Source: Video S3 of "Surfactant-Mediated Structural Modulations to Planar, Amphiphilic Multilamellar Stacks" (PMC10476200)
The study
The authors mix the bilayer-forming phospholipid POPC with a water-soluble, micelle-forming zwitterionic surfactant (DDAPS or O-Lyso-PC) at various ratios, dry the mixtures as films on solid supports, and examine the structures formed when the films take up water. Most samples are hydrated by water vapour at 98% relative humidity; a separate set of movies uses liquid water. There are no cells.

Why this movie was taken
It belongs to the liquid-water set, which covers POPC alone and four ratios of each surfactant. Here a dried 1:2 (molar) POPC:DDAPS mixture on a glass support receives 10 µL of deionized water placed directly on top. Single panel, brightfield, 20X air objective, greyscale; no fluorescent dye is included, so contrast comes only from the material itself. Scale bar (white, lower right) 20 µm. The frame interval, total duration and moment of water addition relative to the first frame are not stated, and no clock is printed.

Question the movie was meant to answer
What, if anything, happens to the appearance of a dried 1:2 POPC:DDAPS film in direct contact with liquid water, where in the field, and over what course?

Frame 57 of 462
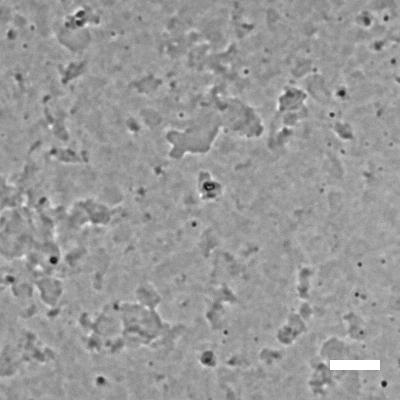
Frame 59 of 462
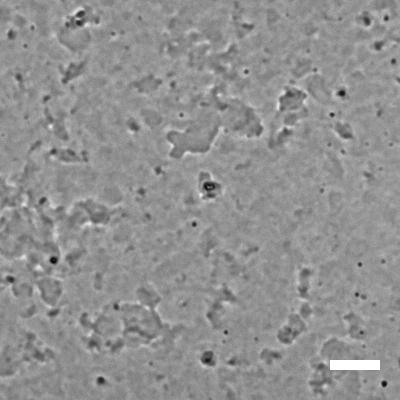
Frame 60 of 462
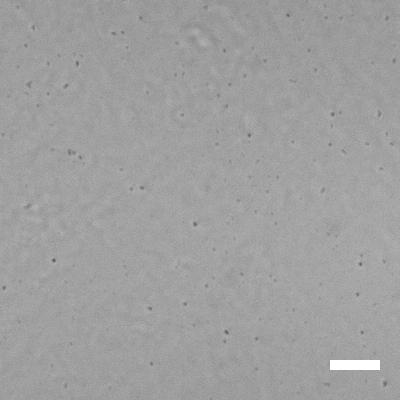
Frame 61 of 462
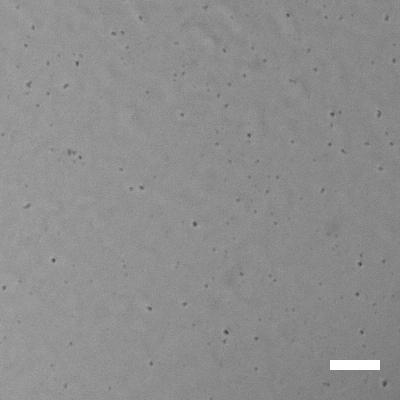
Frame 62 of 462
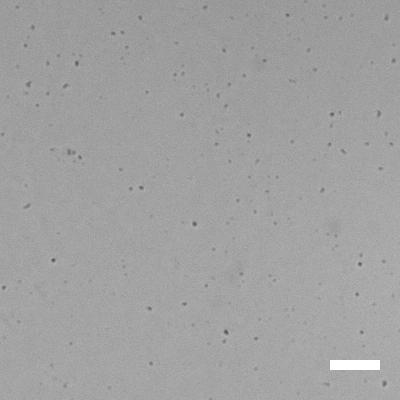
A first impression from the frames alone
Film structure is lost within one frame, then an optically empty lag precedes new assemblies everywhere. Ragged patches and thick clumps are gone between frames 59 and 60, and traces clear by 62. The field then looks nearly empty until pale spots appear from about frame 75 and crowd it by about 110. The specks stay sharp, so this is not refocusing. A fast loss, a lag and then gradual reappearance would fit micellization followed by bilayer formation as DDAPS dilutes below the level needed to solubilize POPC. That route is inferred: the empty stage could also hide a thin hydrated film that was never solubilized.

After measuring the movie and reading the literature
Wetted lipid film vanishes, then rounded structures grow
When water hits a dried phospholipid-detergent film (1:2), the film pattern vanishes from view between one frame and the next, the field stays nearly empty for about a dozen frames, and rounded structures then grow in place across it; whether the film dissolved or only became too faint to see cannot be told from this movie.

The test that would support dissolution did not hold, so that comes first. I had used pure POPC as a control: wetting dims it, yet its pattern seemed to survive at r about 0.60. Most of that came from dark clumps. Masked as in the main movie, POPC falls to 0.04-0.07, just above a null of 0.03. Since pure POPC should not be solubilized by water, a vanished pattern need not mean a dissolved film.

What is seen is nevertheless clear. In this one 1:2 POPC:DDAPS film, image SD falls from 14.6 to 4.7 between frames 59 and 60, and by 64-70 the dry pattern cannot be detected (r 0.015 and 0.035, inside null). Refocusing can mimic the contrast drop and distorts the pattern. The specks cannot rule it out across wetting, because most are not visible in the dry film; afterwards their contrast is steady.

Texture then stays flat to about frame 74, exceeds baseline at 76 and peaks near 150. Growth occurs in 9 of 9 blocks, with onset at 76-82 in eight and 95 in one. Spots are anchored and coarsen, and look like crowded domes by 140-160. Clear vesicle-like rings appear later in other, panned regions, so calling the domes vesicles is inference.

None of five other movies repeats the whole sequence. DDAPS 1:3 and 1:4 lose the film and show no regrowth in held views; 1:1 has no empty stage. This ordering suggests a solubilization boundary, but there is one movie per ratio, and panning in 1:3 later meets a pale mass.

Two mechanisms remain. A faint hydrated film that swells into buds, as known for lipid films, is about 48%: anchored growth favours it, while absent film memory in 62 blocks (p 0.54) and lost patch edges oppose it. Solubilization then bilayer return is about 42%. Its dilution version needs only a tenth or so of the film to enter the drop; otherwise DDAPS stays far above its CMC and the aggregate ratio hardly moves. Transport is about 10%.

The paper reports dissolution into mixed micelles; Figure S3 shows only 1:1 with particulate matter. Lag and regrowth are not described in what I read. Micelle-to-vesicle change on dilution is known in bulk. What is new is a single unreported sequence of uncertain cause. Scattering during the lag, labelled lipid in TIRF, or DDAPS in the drop would decide it.

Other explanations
1) Surfactant-rich clear state (micelles or swollen gel), then bilayers form as DDAPS leaves: about 42%. For: ordering across ratios, one movie each (1:1 no empty stage, 1:2 return, 1:3 and 1:4 no return in held view), and no block-level film memory. Against: anchored spots not seen arriving from solution; masked POPC control; pale mass elsewhere in 1:3. Budget (my calculation; recipe a check, CMC 2-4 mM): full dissolution in 10 uL gives 50 mM DDAPS and an aggregate ratio of about 1.9, hardly changed; only if 10-15% of the film is taken up does it fall to about 0.8-1.2, or if surfactant escapes locally. Needed tests, none possible here: scattering in the lag, labelled lipid in TIRF, DDAPS in the drop, drop volume series. 2) Film washed off and lipid carried in: about 10%. For: flow-like texture in frames 60-61, vesicle mass entering after about 265. Against: growth in 9 of 9 blocks, anchored and earlier. 3) Refocusing: cannot be excluded as part of the contrast drop at 59-60. Focus changes also weaken or invert the dry pattern (27 vs 22 r 0.50; 22-25 vs 53-57 r -0.16), which weakens the correlation test further. It does not explain the later growth (steady specks). 4) Nucleation at specks: not established (near-far 0.091 at frame 90, null sd 0.037; 0.040 at 120, null sd 0.061).

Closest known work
Nearest opened: PMC10433524 (passages): DOPC-drug rodlike mixed micelles become vesicles on dilution toward the CMC as drug leaves the aggregates. Same logic; differs in being 15 nm vesicles in bulk, with no dried film and no lag seen by eye. PMC12716198 (passages): lipid films hydrate into surface-attached micrometre buds or foam-like mesophases before giant vesicles; same look as frames 140-160, no detergent. PMC10035035 (passages): solubilization pathways; its list names Almog 1986, PC vesicle reconstitution by dilution of PC-cholate micelles (not opened). PMC6616946 (passages): background. PMC10476200 (opened): source, dissolution only. Left as new: the disappear-lag-regrow sequence on glass in one 1:2 POPC:DDAPS film, without a shown mechanism.

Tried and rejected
Unmasked POPC correlation of 0.60 as a positive control: withdrawn, it falls to 0.04-0.07 once clumps are masked. Contrast drop as proof of loss: rejected. Specks as reference across wetting: rejected. Blob counting: rejected, about 260 noise blobs in empty frame 66. Pixel-wise film memory: not supported by 62 blocks. Speck nucleation: not established. First growth controls failed (NaN, empty masks) and were redone. Ten literature searches found no film-to-micelle-to-giant-vesicle movie, but match only titles and abstracts.

